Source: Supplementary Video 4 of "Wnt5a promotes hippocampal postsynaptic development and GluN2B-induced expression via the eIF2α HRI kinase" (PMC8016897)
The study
The authors treat cultured mouse hippocampal neurons, brain slices and synaptosomes with the secreted ligand Wnt5a, with or without an inhibitor (HRI-i) of HRI, a kinase that phosphorylates the translation factor eIF2α, and examine synapse structure, protein expression and function.

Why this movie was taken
It is one of four movies of F-actin dynamics in dendritic protrusions (control, recombinant Wnt5a, recombinant Wnt5a plus HRI-i, HRI-i alone). By file order this is HRI-i alone, without added Wnt5a. Mouse hippocampal neurons were transfected with EGFP-LifeAct (F-actin marker, shown in grey) at day 7 in culture and filmed live at day 10 after 1 h of treatment, at 37 °C on a spinning disc microscope with a 100× oil objective. Single panel, one frame every 3 s for 1 min 30 s; the printed clock is min:s. A scale bar is seen in the first frame; its length is not given.

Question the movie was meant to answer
How does F-actin in the dendritic protrusions behave over time in a neuron given the HRI inhibitor alone?

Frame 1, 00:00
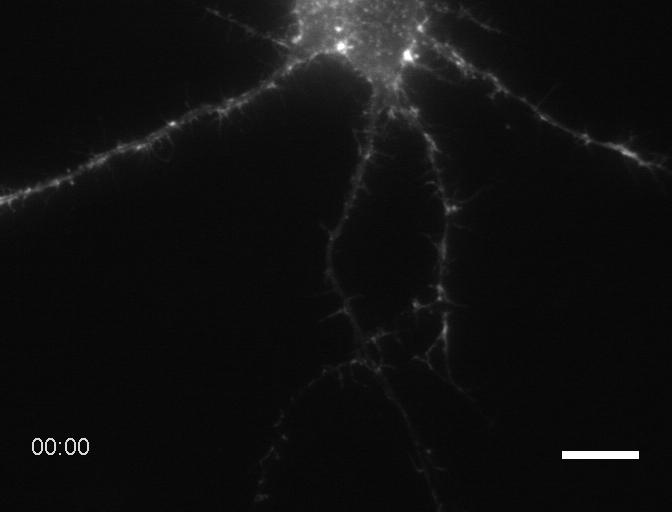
This young hippocampal neuron, ten days in culture, is at the stage when dendrites put out thin protrusions that can meet axons and, in some cases, become spines. LifeAct binds F-actin, so it shows the cell body, several tapering processes (probably mostly dendrites) and the fine protrusions along them. In other neurons, Ena/VASP proteins and formins drive filament growth toward the tip of such protrusions, while myosin II pulls actin back toward the base; dendritic filopodia also contain Arp2/3-branched filaments along their length, unlike the simple bundles of conventional filopodia [PMC9998662]. The balance of growth and removal sets whether a protrusion extends, holds or withdraws, usually within seconds to minutes.

HRI phosphorylates eIF2α, which lowers general translation but favours certain mRNAs. In unstressed neurons HRI is barely detectable, and deleting it leaves basal protein synthesis unchanged [PMC7224698], so one hour of inhibition without Wnt5a might be expected to do little to protrusions. The movie tests how they behave.

At the start, the neuron has an intact arbor. Its dendrites carry many slender, filopodium-like protrusions and few obvious mushroom heads. F-actin is concentrated in patches along the shafts, at protrusion bases and at branch points, as on the forked distal dendrite in the close-up, with two dense foci at the edge of the soma. The thick soma and unbound LifeAct probably add to its diffuse signal. Turnover cannot be judged from one frame.

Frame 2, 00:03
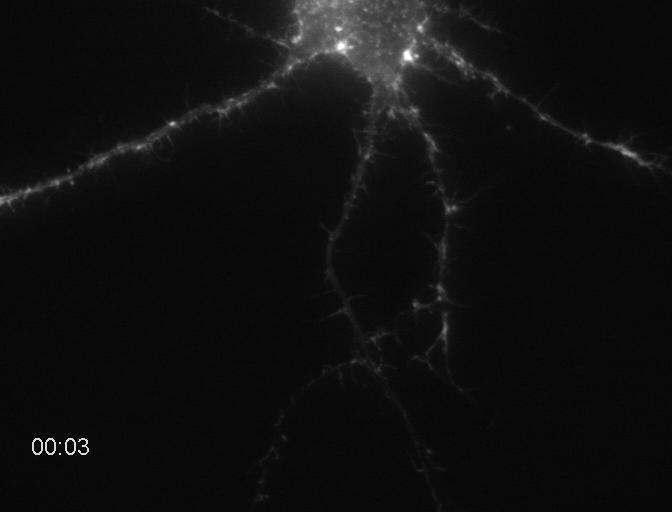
Over these 3 s the neuron keeps its protrusion pattern unchanged, as expected if F-actin in the protrusions is being remodelled at ordinary speed. In other neurons, dendritic filopodia usually move at a fraction of a micrometre to a few micrometres per minute, so 3 s allows only small tip displacements. The dense actin foci at the soma edge, the shaft patches and the forked distal dendrite all persist, so these larger assemblies are stable on this timescale, although their filaments could be turning over inside a constant shape.

The thin distal end of the forked dendrite is near the limit of detection, and the faint side process seen there has no more signal than at 00:00, so it gives no evidence that a filopodium has started to extend. Whether HRI inhibition alters motility cannot be judged from so short a step.

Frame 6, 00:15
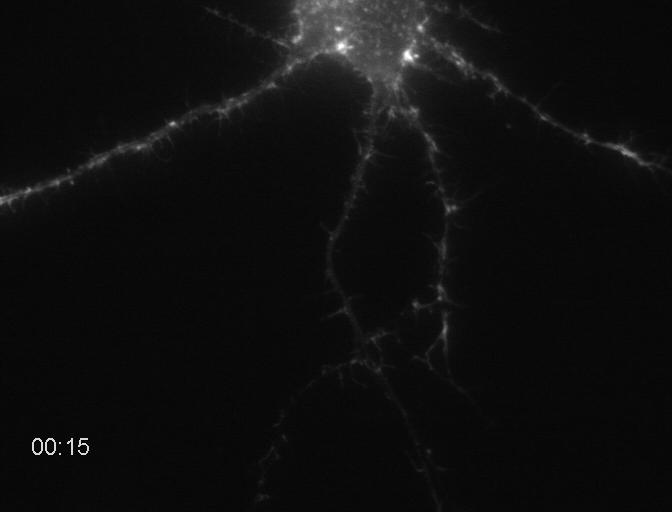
Over these 12 s the neuron holds its protrusions in place. Slender filopodia keep their positions along the dendrites, including the long one at the bright F-actin node midway along the forked dendrite and an upright one on the outer side of the left dendrite, which still stands straight. None clearly collapses or widens into a spine head. The soma-edge foci and shaft patches also persist, so assembly and disassembly are probably close to balanced there, although LifeAct intensity alone cannot show whether individual filaments are being exchanged.

The finest distal processes were all present at the start. A faint strand links the side branch of the fork to the thin distal end, and a dim, beaded process spans much of the gap between the two central dendrites; neither is newly formed, and neither lengthens. LifeAct signal has fallen by about a tenth across the cell, which fits bleaching. HRI inhibition has not visibly dismantled the actin.

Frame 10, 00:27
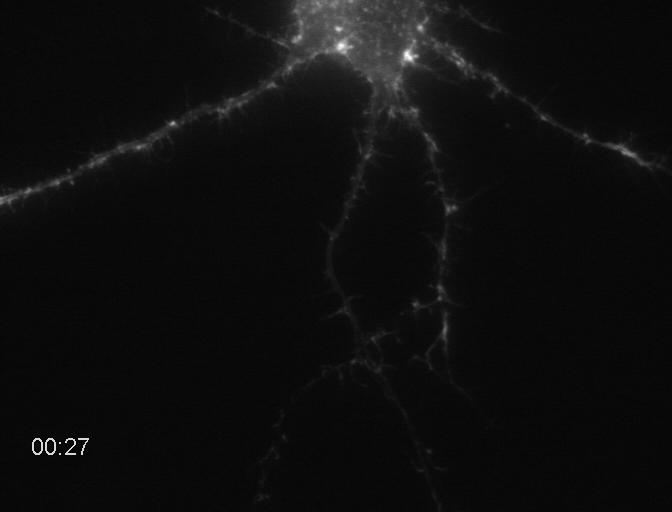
One filopodium begins to move while the rest of the neuron keeps its actin architecture. On the outer side of the left dendrite, the upright filopodium keeps its base but its upper part starts to lean slightly away from the soma, so its F-actin core is probably being bent or pulled rather than dismantled. The cause could be a sideways force from membrane tension, uneven actin flow or drag; the frames do not separate these.

Elsewhere, the soma-edge foci, the shaft patches and the long filopodium at the bright node all stay in place. No protrusion clearly withdraws or broadens into a spine head. Such stable outlines fit tip assembly roughly matching retrograde flow and disassembly, but slow turnover would look the same without bleaching recovery or speckle data. The fine protrusions between the two central dendrites and the faint strand near the distal fork also persist. Signal continues to fall alike across the cell, so the dimmer distal processes probably reflect bleaching rather than actin loss.

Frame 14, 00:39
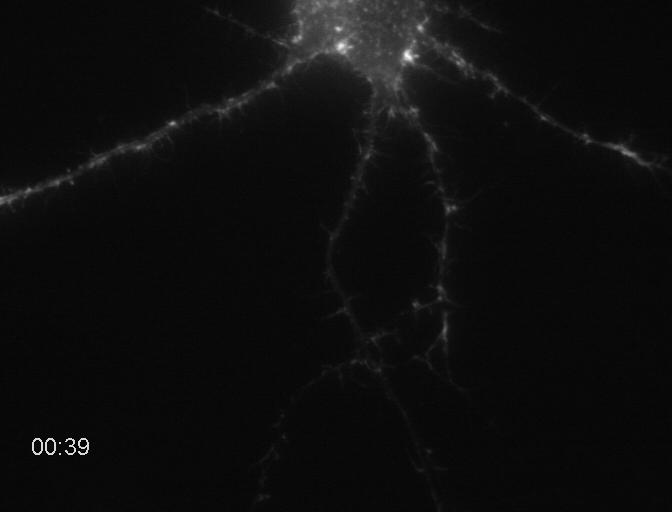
The neuron again keeps its actin framework in place, and remodelling over these 12 s is confined to single fine protrusions. The filopodium on the outer side of the left dendrite leans further away from the soma, with its tip displaced most and its base fixed, as expected of a thin actin-filled process bending about its root. The soma-edge foci, shaft patches and distal fork persist, and no filopodium clearly disappears or swells into a spine head. In this protrusion the base is therefore more stable than the thin end, consistent with anchoring in an actin patch on the shaft; such patches have been proposed as filopodial outgrowth points in other dendrites [PMC5435805], although LifeAct cannot identify Arp2/3 or other regulators.

The long filopodium at the bright node keeps both its base and its path. Its outermost part flickers near the detection limit, without net shortening. The fine processes between the two central dendrites show no steady growth toward each other, so no new contact can be claimed. HRI inhibition is compatible with persistent, still flexible protrusions here.

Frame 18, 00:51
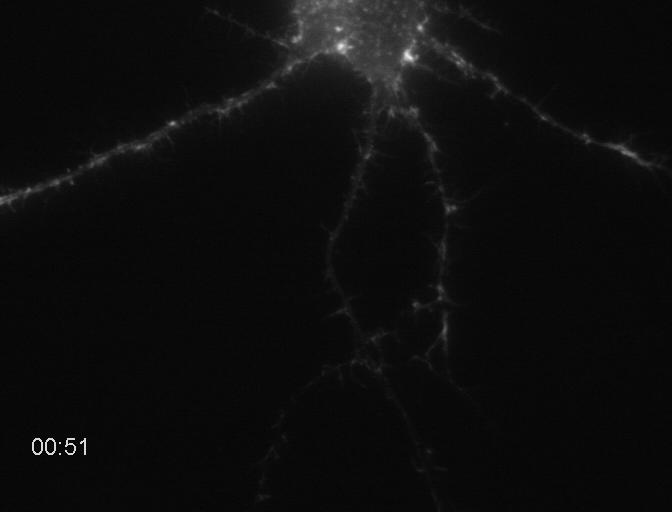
The neuron shows no clear change in protrusion number or type over these 12 s, but the leaning filopodium on the left dendrite now curves. Its lower half stays upright while its upper part tips further from the soma, so bending is concentrating in the distal half instead of the whole process pivoting at its base. Its signal remains continuous, which argues against breakage or loss of the actin core.

The soma-edge foci, shaft patches and distal fork persist, and no filopodium clearly collapses or forms a spine head. These held bases fit protrusions near a balance between tip assembly and actin removal, though slow exchange within the F-actin patches would be invisible here. The long filopodium at the bright node follows the same path as before; its faintest outer end is too dim to measure its exact length. The fine processes between the central dendrites keep their positions without progressive approach, so the neuron is not visibly building a contact there.

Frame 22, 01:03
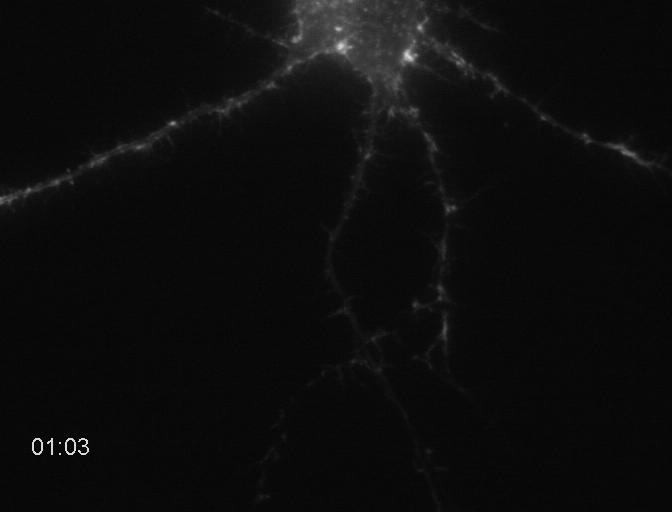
The clearest shape change so far occurs in one protrusion: the filopodium on the left dendrite folds over into a hook. Its lower part still stands on the same base, but within 12 s its distal part drops to lie more nearly parallel to the shaft, pointing away from the soma. The folded process keeps roughly its earlier contour length, so this is mainly bending or buckling of the actin core, not withdrawal. A tip that adheres while actin flows back could buckle in this way, as could membrane tension; no partner or attachment is visible, so the cause is a guess.

The rest of the neuron keeps its protrusions and actin bases, with no clear extension, collapse or spine-head formation. The soma-edge foci and shaft patches persist after just over a minute, which suggests that filament exchange within them is roughly balanced. The long filopodium at the bright node holds its path, and the dim process between the central dendrites persists without lengthening. Total signal is down by about a third across the cell, so fading of the finest tips fits bleaching.

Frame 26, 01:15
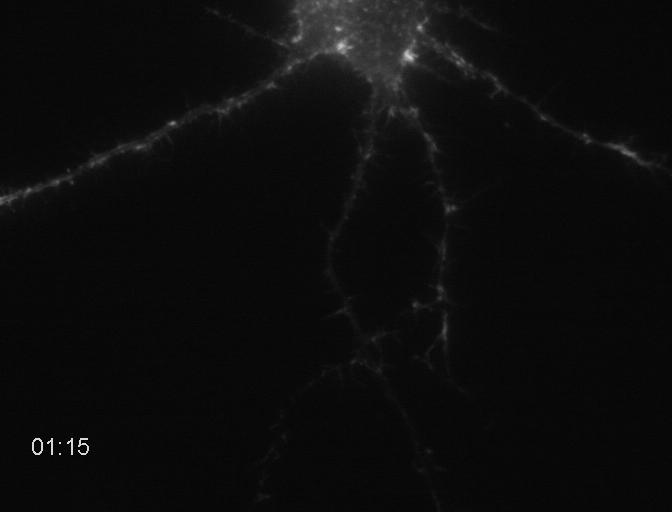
The hooked filopodium on the left dendrite keeps its new shape: its base stays fixed and its distal part remains folded away from the soma. A bend that lasts over 12 s is more than a passing flicker, so the actin core has probably settled in this shape or the tip is being held, though neither filament turnover nor attachment can be seen.

Elsewhere, the neuron holds its protrusions on fixed bases, and no filopodium clearly collapses or forms a spine head. The soma-edge foci, shaft patches and node with the long filopodium persist, as expected if assembly and removal stay nearly matched. Between the central dendrites, the fine process from the left one does not measurably lengthen, and no contact is resolved.

The left central dendrite and its two distal branches look dimmer, as does the thin end beyond the fork, yet their paths are unchanged and the soma and other dendrites have dimmed to a similar degree. That fits bleaching better than filament loss. Under HRI inhibition alone, visible remodelling therefore remains confined to the thin, distal parts of protrusions.

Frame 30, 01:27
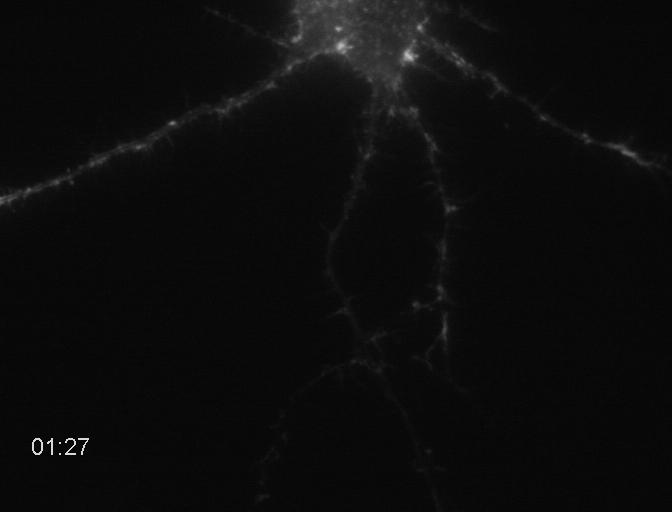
The hooked filopodium on the left dendrite holds its fold for most of this interval and then partly relaxes near its end, its distal part rising and pointing less steeply away from the soma. The process is therefore flexible and still attached at its base, and it neither retracts fully nor forms a head. The faint tip limits any measure of its final length.

The neuron otherwise keeps its protrusions and F-actin foci essentially where they were, so any assembly and removal of filaments still nearly cancel at this resolution. The soma-edge foci, shaft patches and distal fork persist. The long filopodium at the bright node keeps its base and path, but its outer part is hard to trace in this frame, which fits weak, bleached signal at least as well as tip disassembly. The fine process reaching from the left central dendrite makes no advance.

Over 87 s, then, this neuron given the HRI inhibitor alone keeps its protrusions on stable bases while at least one thin end bends markedly. Whether filaments exchange inside the stable patches needs a turnover measurement such as bleaching recovery.

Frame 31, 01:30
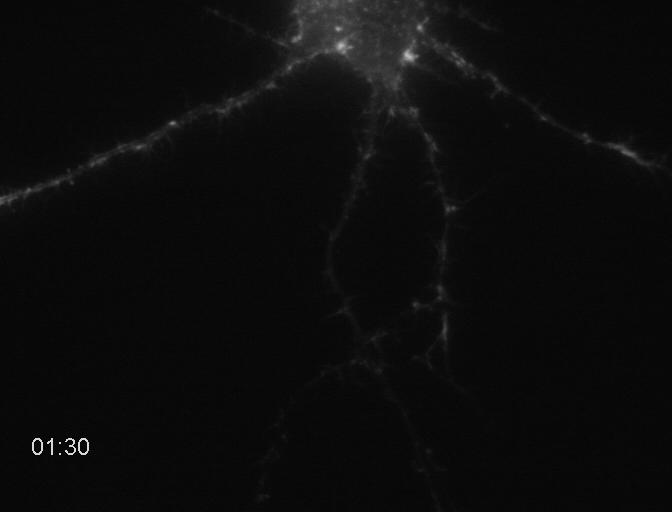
The neuron's protrusions and their F-actin bases do not visibly change over these last 3 s, with the soma-edge foci, shaft patches, distal fork and bent filopodium on the left dendrite all retained. The outer part of the long filopodium at the bright node, hard to trace at 01:27, can be followed again along its earlier path. Regrowing that length in 3 s would be far faster than filopodia usually extend in other neurons, so its earlier fading was weak signal rather than tip disassembly.

Across the full 90 s, this neuron given HRI inhibitor alone keeps a persistent set of protrusions. One filopodium bends into a hook and partly relaxes, while most hold their paths and none clearly forms a spine head. Local assembly and removal of F-actin are probably near balance. The paper's control neuron is also nearly still, whereas the neuron given Wnt5a alone rearranges its fine protrusions far more, so this cell lies closer to control. One neuron per condition, with different signal strength and arbor shape, cannot show how much is due to the inhibitor.

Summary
Dendritic protrusions run on actin: filaments grow largely toward the tip, while retrograde flow and disassembly remove them, so the balance decides whether a protrusion extends, holds or withdraws. LifeAct reports where F-actin lies, not how fast it is exchanged. At 00:00 this neuron carries many slender, filopodium-like protrusions, with dense F-actin at the soma edge, along dendrite shafts and at protrusion bases and branch points. These foci and bases stay in place to 01:30. One filopodium on the outer side of the left dendrite moves clearly: upright until about 00:15, leaning away from the soma from 00:27 to 00:51, folded into a hook by 01:03, and partly relaxed by 01:27, on a fixed base throughout. The long filopodium at the bright node keeps its path; its tip only flickers near the detection limit. Dim processes between the central dendrites persist without growing. The neuron forms no clear spine head and loses no clear protrusion. Its signal falls by about 40% at a similar rate in soma and dendrites, probably from bleaching, so fading of thin ends cannot be read as filament loss.

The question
In this neuron given HRI inhibitor alone, F-actin in the protrusions keeps its overall distribution for 90 s. Bases and bright foci hold, most protrusions stay on their paths, and the clearest motion is bending of one filopodium between 00:27 and 01:03. In the paper's other movies the control neuron is also nearly still, the Wnt5a neuron rearranges its fine protrusions most, and the neuron given Wnt5a plus inhibitor lies between that and this one. The fine-structure pattern 75 s later matches the start with a correlation of about 0.99 in control, 0.93 here, 0.87 with Wnt5a plus inhibitor and 0.79 with Wnt5a. The inhibitor alone therefore does not produce Wnt5a-like motility in this cell. This fits work in which HRI is barely detectable in unstressed neurons and its deletion leaves basal protein synthesis unchanged [PMC7224698]. The answer is partial: there is one cell per condition, arbor shape and signal differ, and submicrometre tip motion and filament exchange are unresolved. Several cells with tracked tips are needed.

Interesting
First, a short side protrusion on the right central dendrite, just above its fork, ends in a bright F-actin spot at 00:00 that persists to 01:30, and a very dim, beaded strand continues from it toward the left central dendrite in the same place throughout. It could be an early spine-like head, a short branch tip, or part of a bridge between the dendrites. Confidence is high that spot and strand persist, low on identity. Test with a membrane fill plus PSD-95 and presynaptic labels.

Second, two dense foci at the soma edge outlast the bending of filopodia. They could be stable actin assemblies, adhesions or folded membrane where processes emerge. Confidence is moderate that they are F-actin-rich, low on function. Test with bleaching recovery, z-stacks and adhesion markers.

Third, one filopodium folds into a hook while its neighbours barely move. It could buckle under actin flow with its tip held, be bent by membrane tension, or be pulled by an unlabelled neighbour. Confidence in the bending is high, low on cause. A thin looped process on the other side of the same dendrite, by contrast, keeps its outline to the end and only dims. Test with z-stacks, a membrane label for all cells, and myosin II inhibition.

